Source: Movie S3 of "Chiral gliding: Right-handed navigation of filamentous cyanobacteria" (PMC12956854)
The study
The authors film filaments of the cyanobacterium Lyngbya lagerheimii, each a flexible chain of cells that glides on surfaces, can reverse its direction and secretes slime. They ask how the physical environment affects gliding, using experiments, simulations and a theoretical model.

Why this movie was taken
It is part of the droplet experiment. Filaments are mixed into a droplet of liquid medium (most likely BG-11 thickened with 0.7% xanthan; the caption does not say) of a few microlitres, placed on BG-11 agar. The large disc is the droplet; around it is agar exposed to air. Single panel, time-lapse phase contrast on an inverted microscope. Filaments are dark lines. Yellow is not fluorescence: it is added by image processing wherever a pixel is now brighter than its darkest earlier value, so it marks places where something dark has been before. The authors use it as a proxy for slime traces left on the substrate. No treatment or mutant. Frame interval and scale are not given.

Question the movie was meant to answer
What paths and shapes do filaments take inside and outside the droplet, and how do their paths relate to existing traces?

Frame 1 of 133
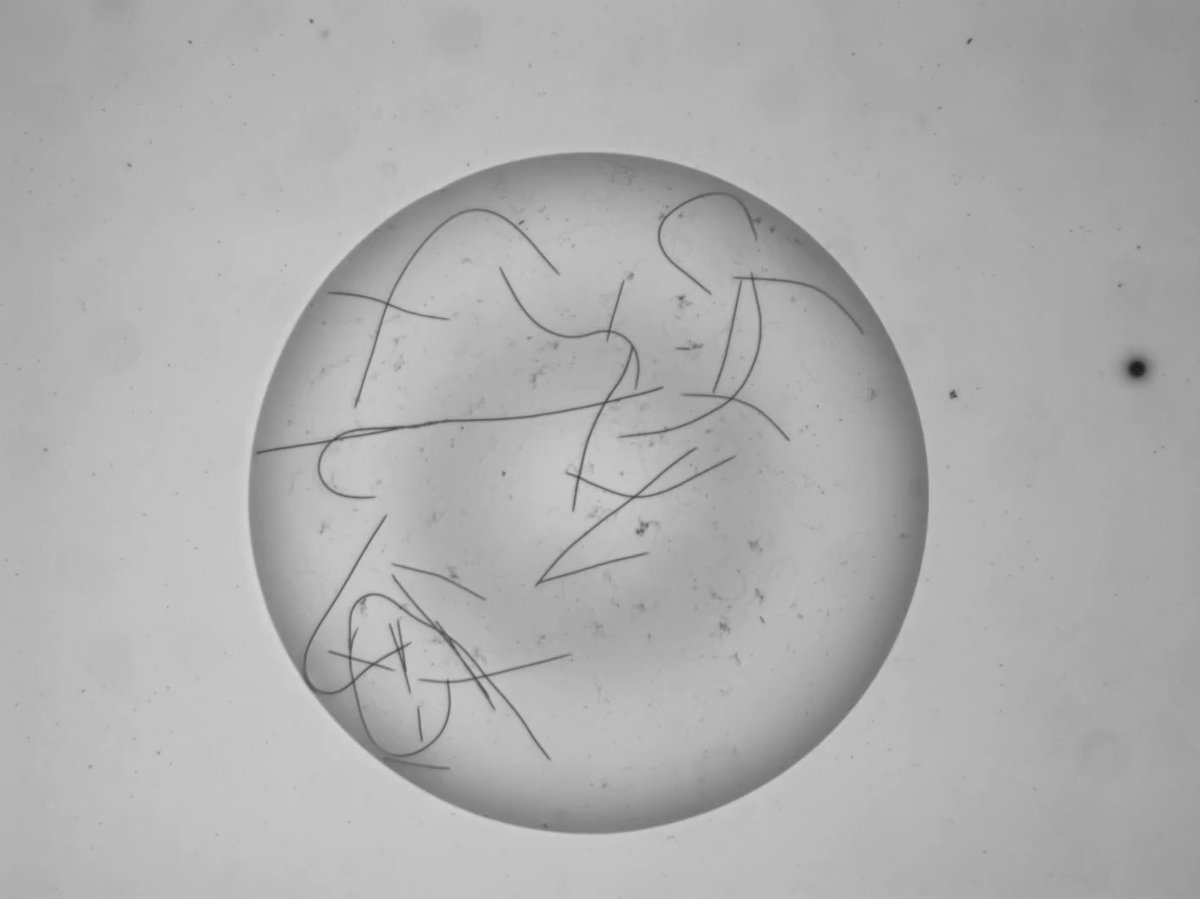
Each dark line is a filament of *Lyngbya lagerheimii*, a flexible chain of cells that moves as one body. In filamentous cyanobacteria generally, gliding requires contact with a surface and goes along with slime secretion. How the force is made is still debated, but the cells must push in a common direction, and a reversal means that the whole chain switches polarity. Thrust along such a slender body competes with its bending stiffness, so obstacles can deflect or buckle it.

The experiment offers two environments: liquid over agar inside the droplet, and air-exposed agar outside, where probably only a thin water film remains. Between them lies the contact line, where surface tension could hold a filament back. Slime left behind may also guide later passages.

At the start, all the recognisable filaments, roughly two dozen of very different lengths, lie within the droplet, and the surrounding agar is empty. Most are straight or gently arched and cross freely without bundling, as expected of stiff chains not yet following one another. A few form hooks, and two bend near the droplet margin, perhaps deflected by it; another has one end at the edge. The sharp V near the centre could be a kinked filament or two touching tips. No traces are marked because no history exists yet, and one frame cannot show who is gliding.

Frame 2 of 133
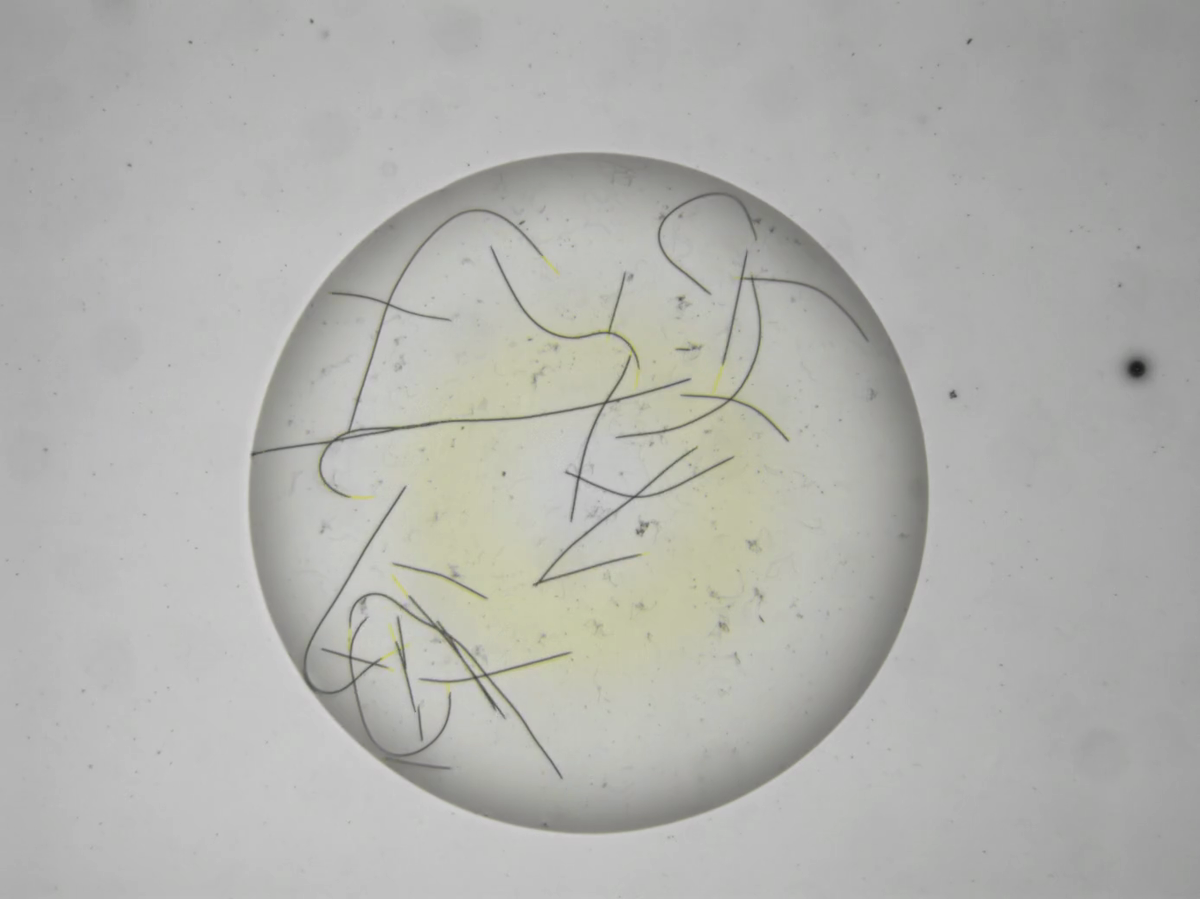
Many filaments are now clearly gliding, each moving lengthwise along the curve its body already occupies. The arched filament near the upper left margin, the S-shaped one beside it and the loops at lower left each withdraw their rear end and advance their front, while their bends stay almost in place. Thrust is therefore mostly tangential, and the leading end sets a path the rest follows. Sliding sideways is probably resisted by adhesion, slime or the viscous medium.

Short marks behind several rear ends show ground just vacated, possibly carrying slime; the broad central tint follows a brightness change across the droplet, not filament paths.

The long line is probably two overlapping filaments: the hooked one glides inward, while the other's tip reaches the contact line. In the V, one arm shifts slightly while the other stays still, favouring two touching filaments over a kink. Some others barely move, and none has left the droplet.

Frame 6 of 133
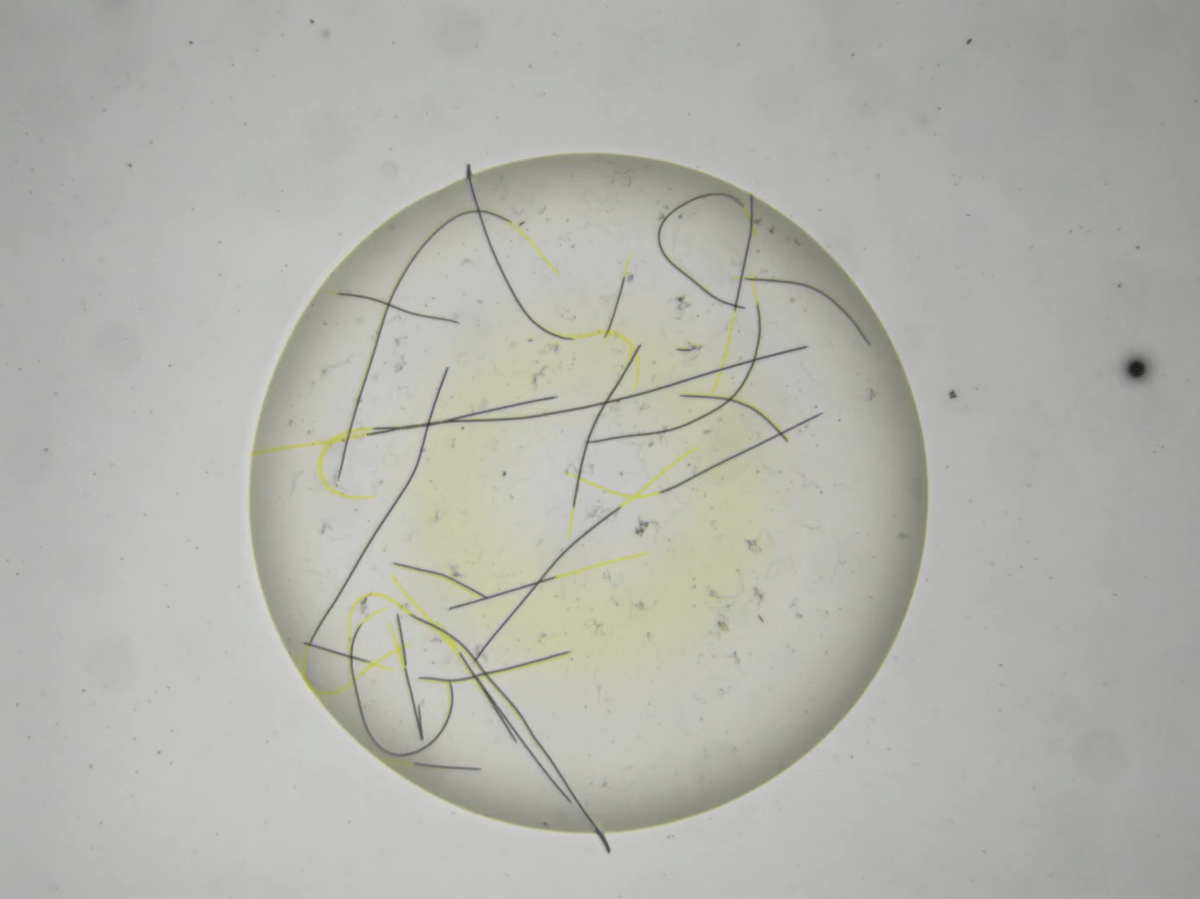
Filaments have met the contact line with different outcomes, which suggests it is a barrier that thrust can sometimes overcome. The S-shaped filament and a long one at the lower margin both push their tips just onto the air-exposed agar. Each slows near the edge, and its protruding tip looks thicker and darker, probably because it drags out a small water meniscus whose surface tension opposes it. A shorter filament at the upper right has stalled with its tip at the edge. The filament touching the left margin has instead backed away, leaving a trace to the edge and consistent with a polarity reversal there.

The looped filament at lower left clearly reverses: one end withdraws, pauses, then re-advances along the trace it had left, far from any boundary at its tip. The hooked filament beside it has slid out of its bend, leaving the hook as a trace. The former V arms glide past each other, confirming two filaments. Crossings still do not produce lasting bundles.

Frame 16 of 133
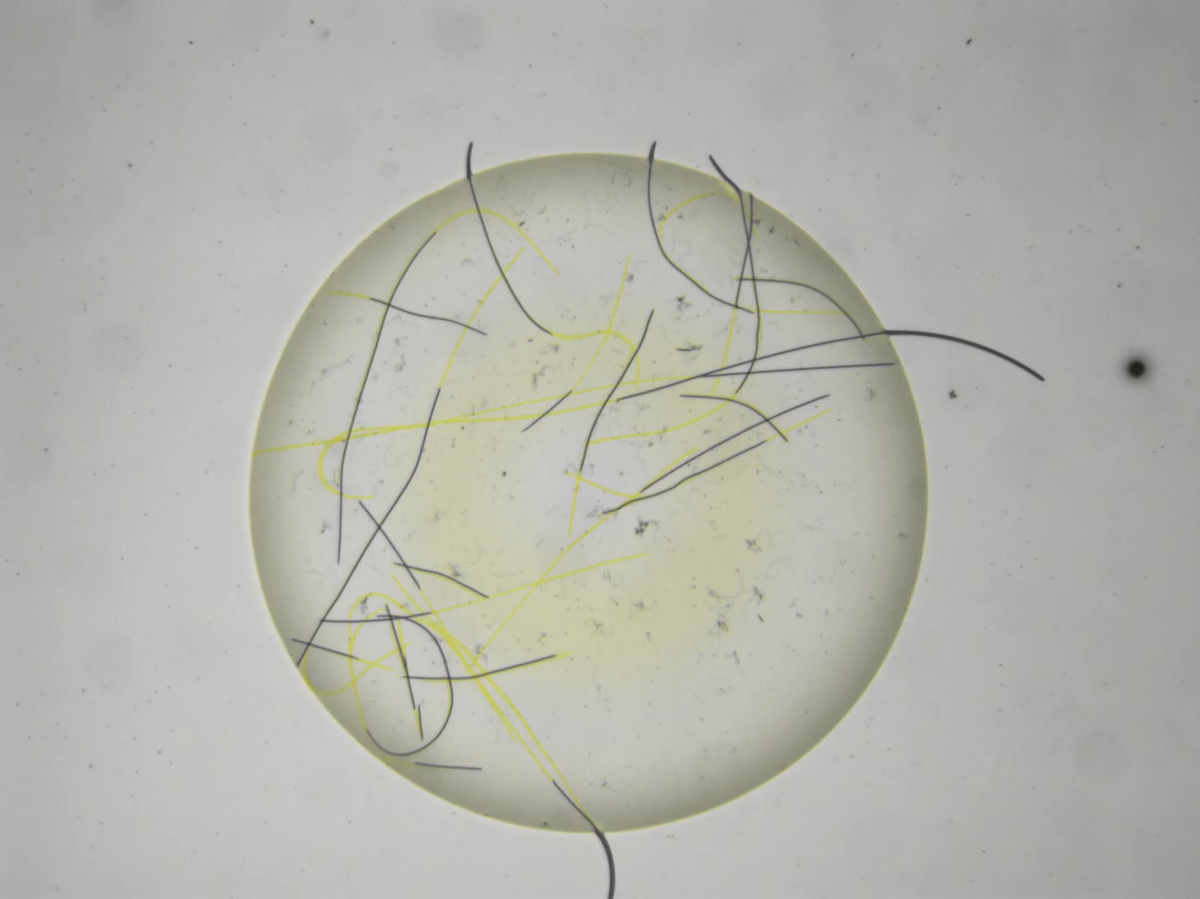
More filaments now cross the contact line, so it deflects or delays them without sealing the droplet. The long central filament stays nearly straight inside, slows by about a third as its tip crosses, regains its earlier pace within about five frames and bends over air-exposed agar; the lower one also curves outside. The brief slowing fits a surface-tension cost paid mainly at the tip. Both turn clockwise in this view, but two paths are too few to infer intrinsic handedness, and a third, emerging beside the stalled filament at the upper right, is first bent the other way along the edge. Their outer parts look thick, probably because a water meniscus clings to them. The S-shaped filament still barely advances at its exit, so thrust and resistance may be nearly balanced there.

The upper looped filament glides inward, then reverses; instead of retracing its arc, it heads straight to the margin and crosses. A trace can therefore be abandoned. In contrast, the long filament at left moves away from the edge, reverses in the interior and returns along its own track.

Parallel traces converge on the lower exit, and two filaments may have used it. A few short filaments remain almost still.

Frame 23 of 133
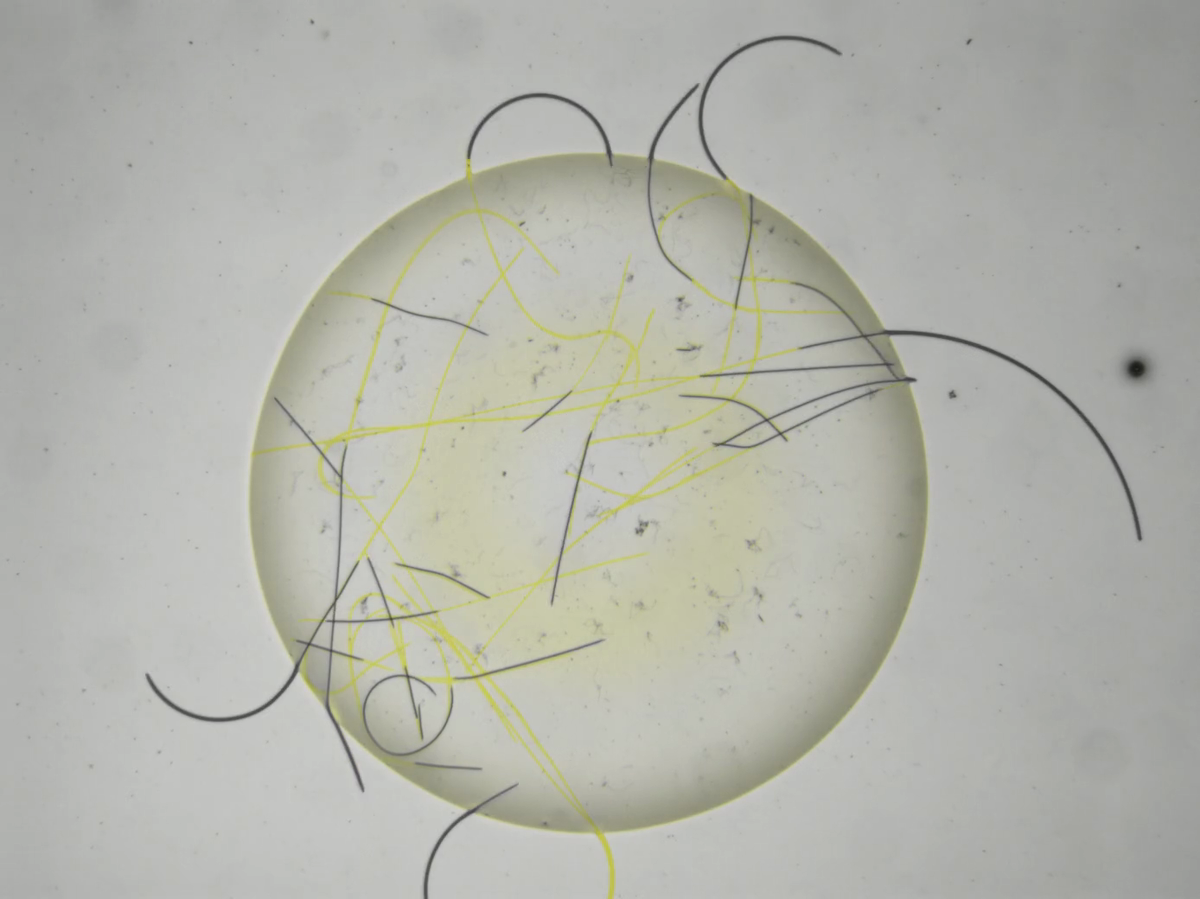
Gliding on the air-exposed agar now shows a consistent handedness: at least five filaments that left the droplet at different places around its margin all bend clockwise in this view, in arcs whose radius ranges from about a fifth to seven tenths of the droplet's. This strengthens the earlier hint from two paths. The edge can first push a tip the other way: the one bent along the upper right margin turns clockwise only once clear of it, and one just leaving at the lower left is also deflected anticlockwise as it crosses and has not yet turned back. A water meniscus has no preferred side, so the bias probably comes from the chain itself, perhaps from helical propulsion or axial rotation turned into steering by contact with the agar. Inside the droplet many filaments still run straight, although the looped one at lower left also closes a tight clockwise circle.

The S-shaped filament, nearly stalled at its exit, speeds up as more of its body emerges; its rear then clears the margin as its tip re-enters the droplet. The filament from the lower exit, apparently the same one returning, also curves back in. Such turning brings filaments home without a polarity reversal. At the right margin, several others remain held up near the edge.

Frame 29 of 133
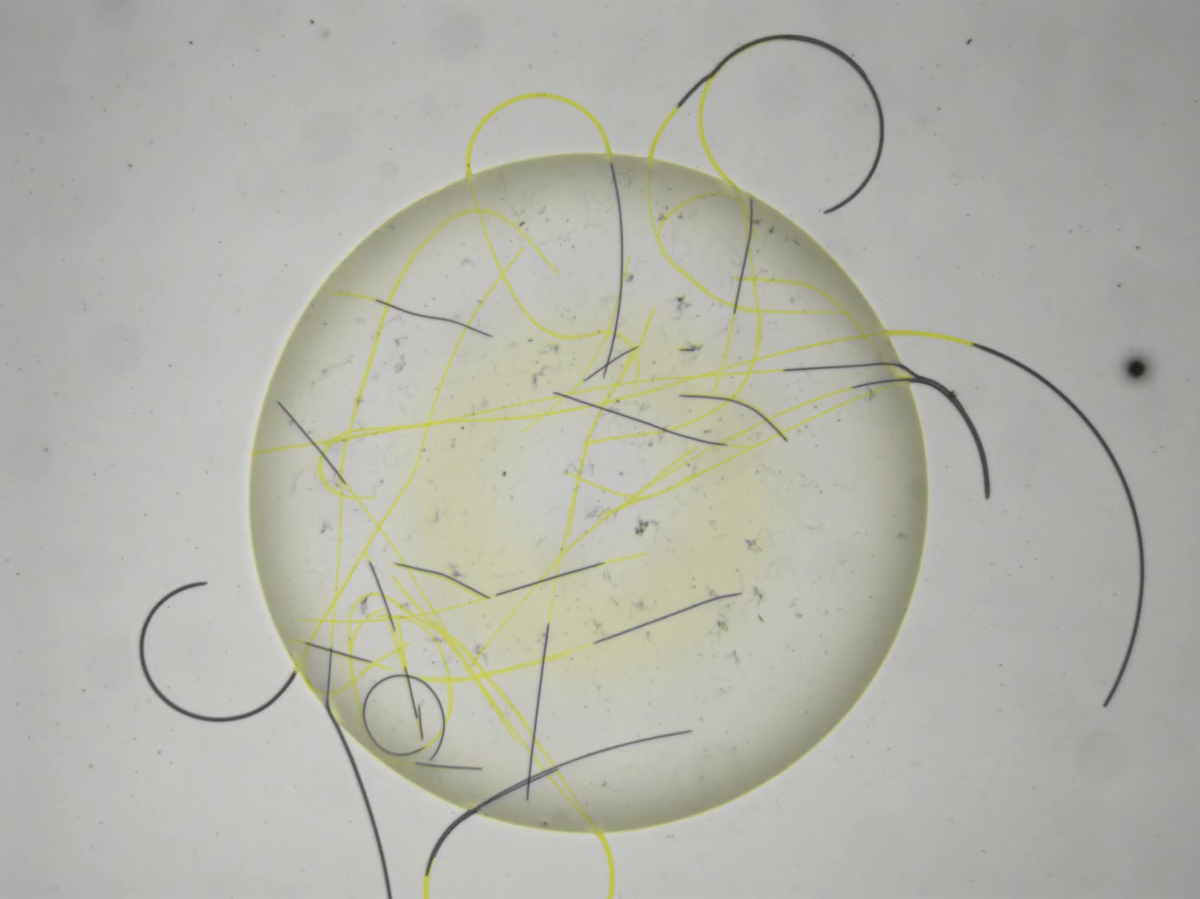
Handed turning depends on where the filament is gliding, so it is not a fixed curl of the chain. The S-shaped filament and the one from the lower margin re-enter the droplet and continue along much straighter paths; their trailing parts still follow the tight arcs outside. Probably the thin film on the agar gives the contact or friction that turns propulsion into steering, and this weakens under bulk liquid.

Filaments are also starting to share paths outside. At the upper right, one runs into its neighbour's flank and, instead of crossing as filaments did inside, turns onto the same arc behind it. Slime could guide it, but capillary attraction through the shared water film would look the same. At the right margin, the delayed filaments break out through nearly one exit and bend clockwise together; the first may have wetted the way for the others.

One filament there instead glides inward, bending off the existing traces, which suggests it reversed at the edge.

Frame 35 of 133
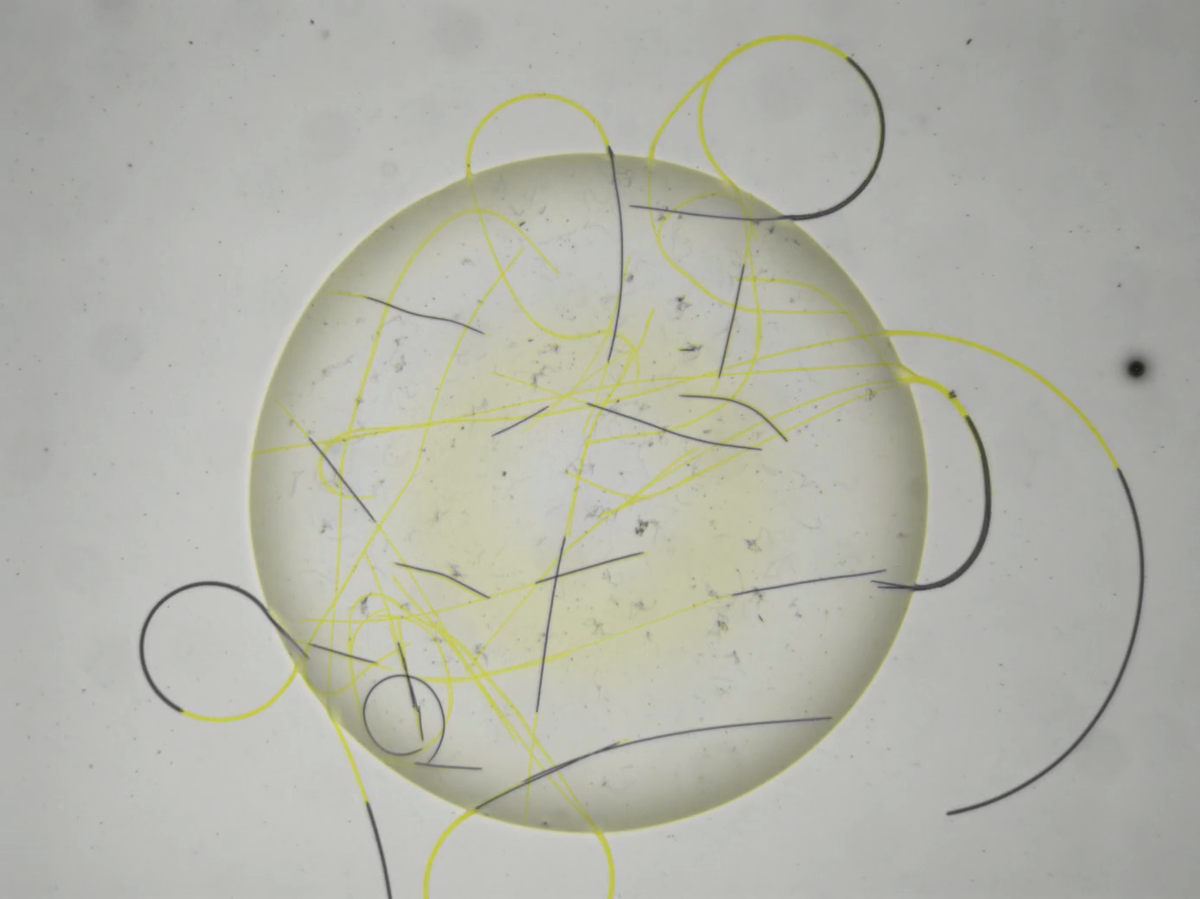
The air-exposed agar is turning filaments back into the droplet, and re-entry is easy. The filaments that broke out together at the right margin complete a clockwise half-loop and cross back without the pause seen on exit. Surface tension probably resists a tip leaving the liquid but not one rejoining it. Once inside, their tips splay apart although their bodies outside remain one thick strand, which favours capillary attraction over sticky slime as what binds them. The filaments at the upper right and left also loop home, the former straightening inside. The longest filament is still outside on a wider arc.

The short filament held at the upper right edge since frame 4 finally backs inward, so a long stall does not disable a chain.

The formerly S-shaped filament first glides further inward, then reverses mid-droplet and backs along its own track until its former rear end pokes out where it came in. Continuing along its old arc would mean turning anticlockwise, so its next path tests whether trace-following or handed steering dominates.

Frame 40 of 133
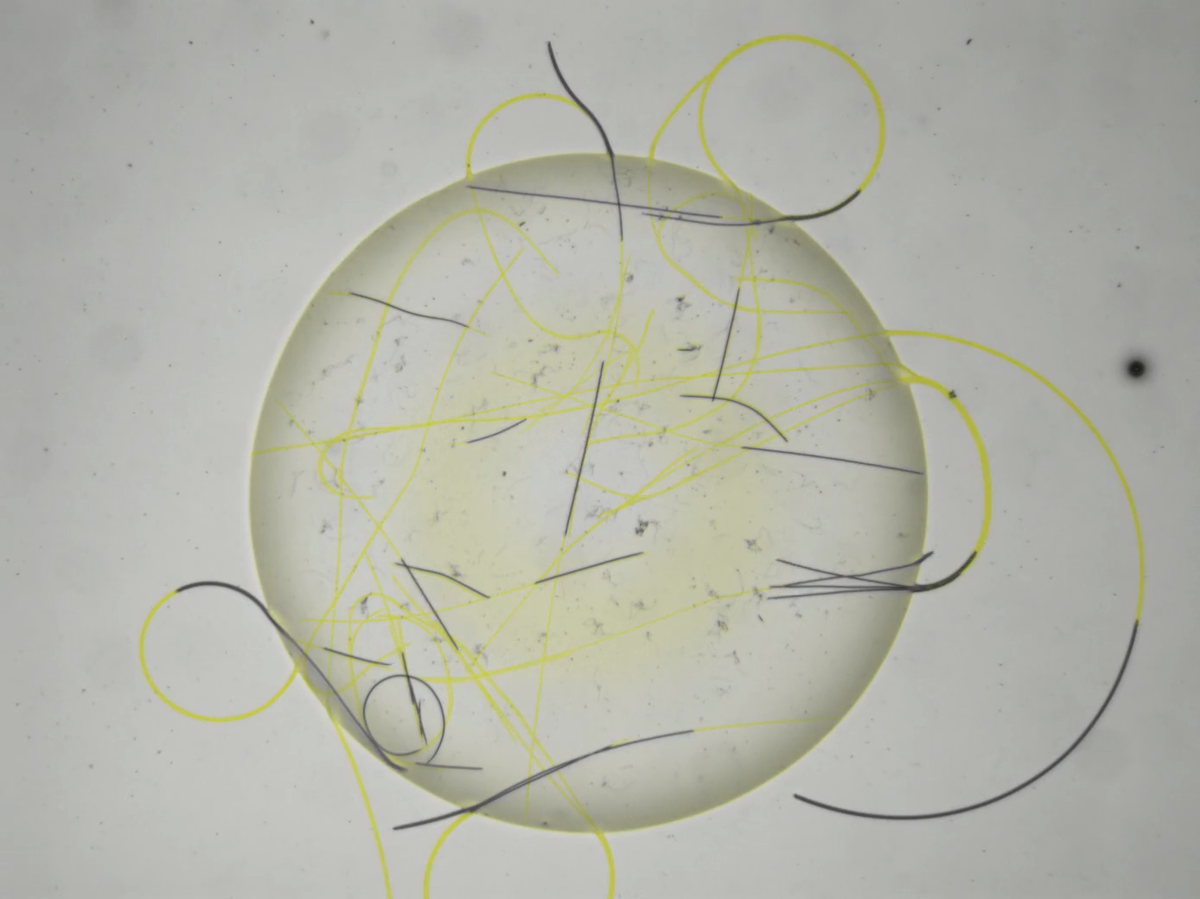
Handed steering beats trace-following in the test set up last time. The formerly S-shaped filament backs out along its own arc for a short stretch, then leaves it and bends clockwise onto fresh agar. The filament in the lower droplet, apparently the one that looped back earlier, does much the same after reversing: its tip emerges where it came in, passes the old loop and turns slightly clockwise. A permanently bent chain would have retraced its circle anticlockwise. Handedness therefore appears to follow the travel direction after a polarity switch, as expected if propulsion rotates the chain like a screw; rotation itself is not visible here. The trace may still guide briefly, although stiffness and the exit direction could explain that first stretch.

Inside, the returning upper-right filament runs nearly straight across to the opposite margin, and the right-hand strand splays further. Beside its re-entry point, another filament pauses at the edge, then pokes out, perhaps helped by the water already drawn there.

